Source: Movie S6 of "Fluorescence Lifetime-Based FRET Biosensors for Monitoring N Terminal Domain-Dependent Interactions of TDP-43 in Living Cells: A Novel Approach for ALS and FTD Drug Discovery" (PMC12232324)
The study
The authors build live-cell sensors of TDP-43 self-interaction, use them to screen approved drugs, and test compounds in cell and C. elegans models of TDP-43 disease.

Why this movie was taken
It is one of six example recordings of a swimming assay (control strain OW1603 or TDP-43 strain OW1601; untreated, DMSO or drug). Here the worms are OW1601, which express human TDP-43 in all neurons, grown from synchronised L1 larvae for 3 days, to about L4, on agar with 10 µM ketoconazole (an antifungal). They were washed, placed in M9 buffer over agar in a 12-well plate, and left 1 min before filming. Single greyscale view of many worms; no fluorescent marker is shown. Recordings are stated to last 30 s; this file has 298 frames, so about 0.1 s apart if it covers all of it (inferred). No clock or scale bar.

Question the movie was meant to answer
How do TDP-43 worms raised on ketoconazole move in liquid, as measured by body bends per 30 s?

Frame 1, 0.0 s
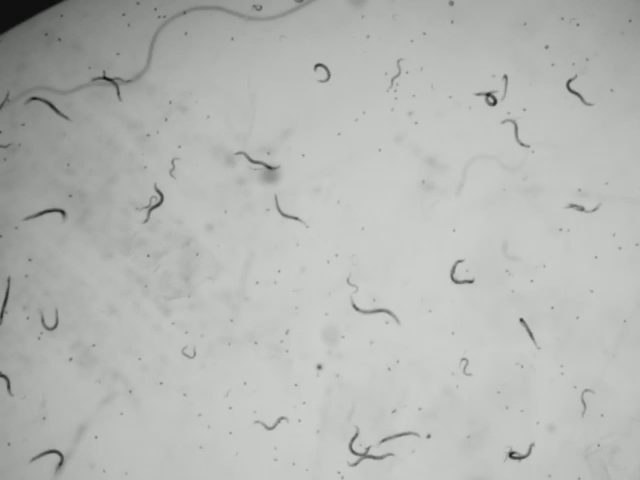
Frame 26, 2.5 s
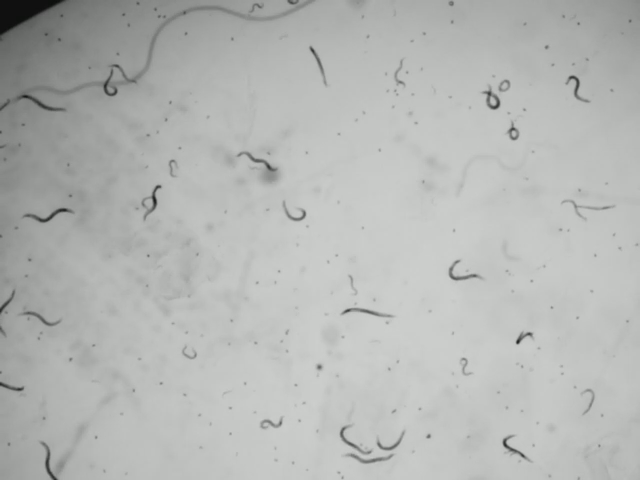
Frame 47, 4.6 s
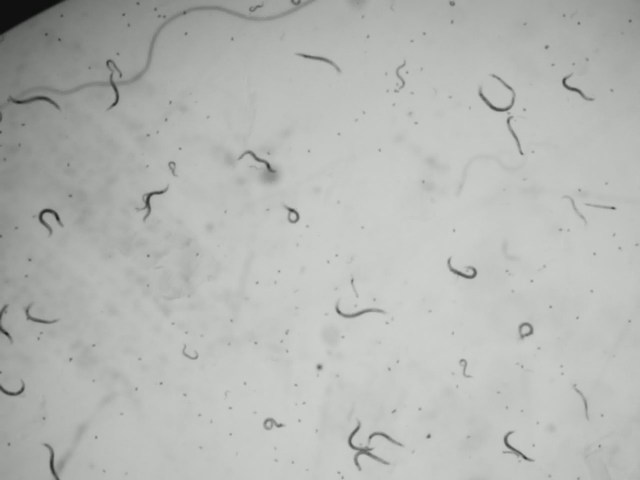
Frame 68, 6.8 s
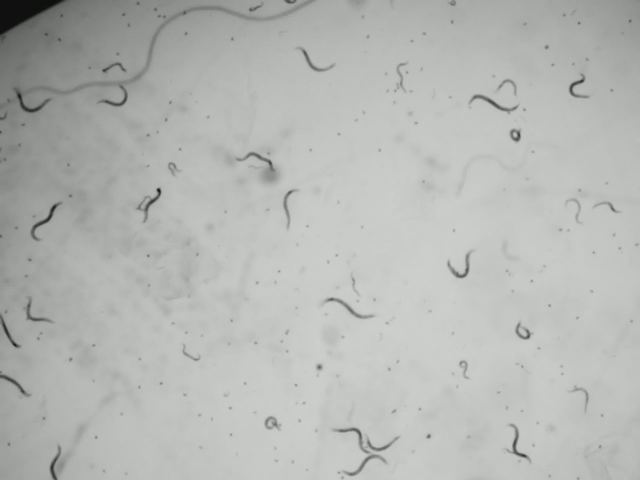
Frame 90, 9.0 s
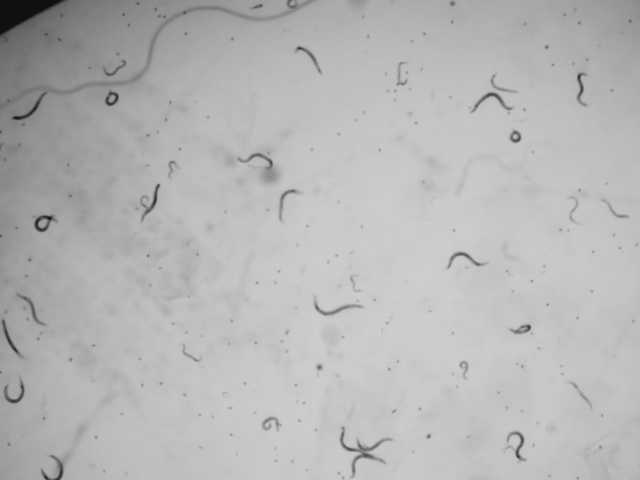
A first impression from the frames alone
Persistently one-sided benders turn slowly on the spot, in opposite senses. Seen: the open side of the thin worm's C faces up at 0-2 s, right at 3-11 s, down at 13-18 s, left at 23-27 s and up-left at 28-29 s. That is close to one full clockwise turn in 30 s with little displacement. The larger worm's C opens right at 17-20 s, up at about 21-22 s and left from about 25 s, so roughly half a counterclockwise turn. Earlier notes described the one-sided bends but not this rotation. Known: at this scale, strokes biased to one side tend to turn a swimmer rather than carry it forward. Inference: dorsal-ventral imbalance costs these worms their heading as well as counted bends, and turning rate could measure that imbalance more sensitively than bend count. The opposite senses could mean that opposite muscle sides dominate, that the worms lie on opposite flanks, or that one is moving backward.

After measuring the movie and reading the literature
Lopsided swimming worms spin slowly on the spot
Two slow TDP-43 worms that bend mostly to one side each turned about once on the spot in 30 seconds, in opposite senses; swimming mechanics accounts for most of it, some healthy control worms turn just as fast, and one of the two kept turning the same way after its body waves reversed and its bend changed sides.

The first reader saw two worms near the left edge, bending mainly to one side and turning on the spot in opposite senses. Both turns are real. The thin worm's body axis rotates 344° clockwise while its centroid moves 0.4 body length, and 97% of its frames bend the same way. The larger worm rotates 437° counterclockwise once an end-labelling swap inside a loop is corrected. Debris stays put, so drift is not the cause.

One part of the description is wrong. The larger worm is not persistently one-sided. At about 13-14 s its bending wave reverses direction along the body and its dominant bend changes side, yet the spin carries on. The same end is darker before and after, which argues against a tracking error, although the coiled frames between were not fitted.

Untested first: no dorsal or ventral marker is visible, head and tail could not be assigned, and a half roll in the coil was not excluded. So dorsal-ventral imbalance is not shown. For the larger worm a fixed weak side is disfavoured, because wave reversal should then have reversed the spin.

What can be shown is mechanical. Bend side taken with wave direction predicts turning in 21 worms of this movie (rho -0.70; -0.60 without these two) and in 38 control worms (-0.69). A drag calculation from body shapes alone gives 280-379° for the thin worm against 318° seen, and 260-421° for the larger against 379°, though at different drag ratios. The rule is not universal: sign agrees in 17 of 19 strongly biased segments here but in 9 of 18 in untreated TDP-43 worms, and the drag model fails in the 5 ketoconazole control worms.

The disease inference fares less well. Bias is larger in TDP-43 worms (0.59 against 0.16), with one movie per condition. Turning rate is not (p 0.29), and 5 of 12 DMSO controls exceed 8°/s, against 3 of 21 here. Turning rate is thus not shown to beat bend count; signed curvature is the better candidate, and CeleST already measures it.

The source paper counts bends only. Coiling and weak thrashing in hTDP-43 worms are published, as is circling from dorsal bias in crawling worms. I found no report of this rotation in TDP-43 swimmers, but it is a new case of a known kind. The lead worth following is the joint switch of wave direction and bend side, which rests on one worm.

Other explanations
1. Flow or drift: under 5%. Debris still; the two worms turn oppositely. Neighbour contact: not separately tested, and the thin worm touches nothing for most of the movie.
2. Only the bend position moves, axis still: excluded for the thin worm; under 5% for the large worm, given dark-end identity.
3. Tracking end-swap creates the large worm's switch: about 5-10%. A swap would imitate exactly this signature (both signs flip, rotation kept), and one was found at frame 93. Against it: at frames 124-139 the pale end stays at the right through the coil, and the same end is darker before and after. Coiled frames themselves were not fitted.
4. Fixed dorsal or ventral imbalance: possible for the thin worm (constant wave and bend side). For the large worm a fixed side should have reversed the spin when the wave reversed; it did not. It survives if the worm also rolled half a turn during the coil, about 35%; not resolvable here.
5. Opposite senses from opposite flanks: cannot tell. From one worm swimming backward: not sufficient alone, since the large worm used both wave directions with one turning sense.
6. TDP-43- or ketoconazole-specific spinning: disfavoured; 5 of 12 DMSO control worms exceed 8°/s, up to 14°/s.

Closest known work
Nearest: PMC4102393 (CeleST; opened, passages read). Same: swim Asymmetry is mean curvature per stroke, positive or negative by side; travel speed is plotted against it; reverse swimming is scored; asymmetry and curling rise with age. Differs: no turning rate and no TDP-43 in passages read.
PMC10163325 (opened, passages read): pan-neuronal hTDP-43 worms thrash less, translocate less and coil. Differs: no directional bias or rotation in passages read.
PMC6173582 (opened, passages read): activating AS motor neurons biases bends dorsally and worms crawl in circles. Differs: crawling, optogenetic cause, side known.
PMC3391229 (opened, passages read): trails and turns of crawling worms from piecewise body curvature.
PMC7986531 (opened): nothing on circling found. PMC7819614, PMC4653917 (search abstracts only): steering by curvature. Srivastava 2009 on turning in swimming worms is cited in CeleST; not found for opening.
Left as new: rotation measured in TDP-43 swimmers (2 worms), and the joint switch of wave direction and bend side (1 worm).

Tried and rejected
Raw +257° for the large worm: rejected, end-swap in a loop. Unsigned |bend| against |turning rate|: no relation in this movie (rho 0.16, p 0.34), so bias size alone does not predict turning. Untreated TDP-43 segments: sign rule at chance, 9 of 18. Turning rate as a strain discriminator: no difference (p 0.29). Further wave reversals: 2 of 75 pieces; the control one has no stable dark end, so not used. Drag ratio 1 under-predicts, 138° and -167°. Head/tail and dorsal/ventral could not be assigned. A shape fit through the coils, and a test of rolling, were not run.

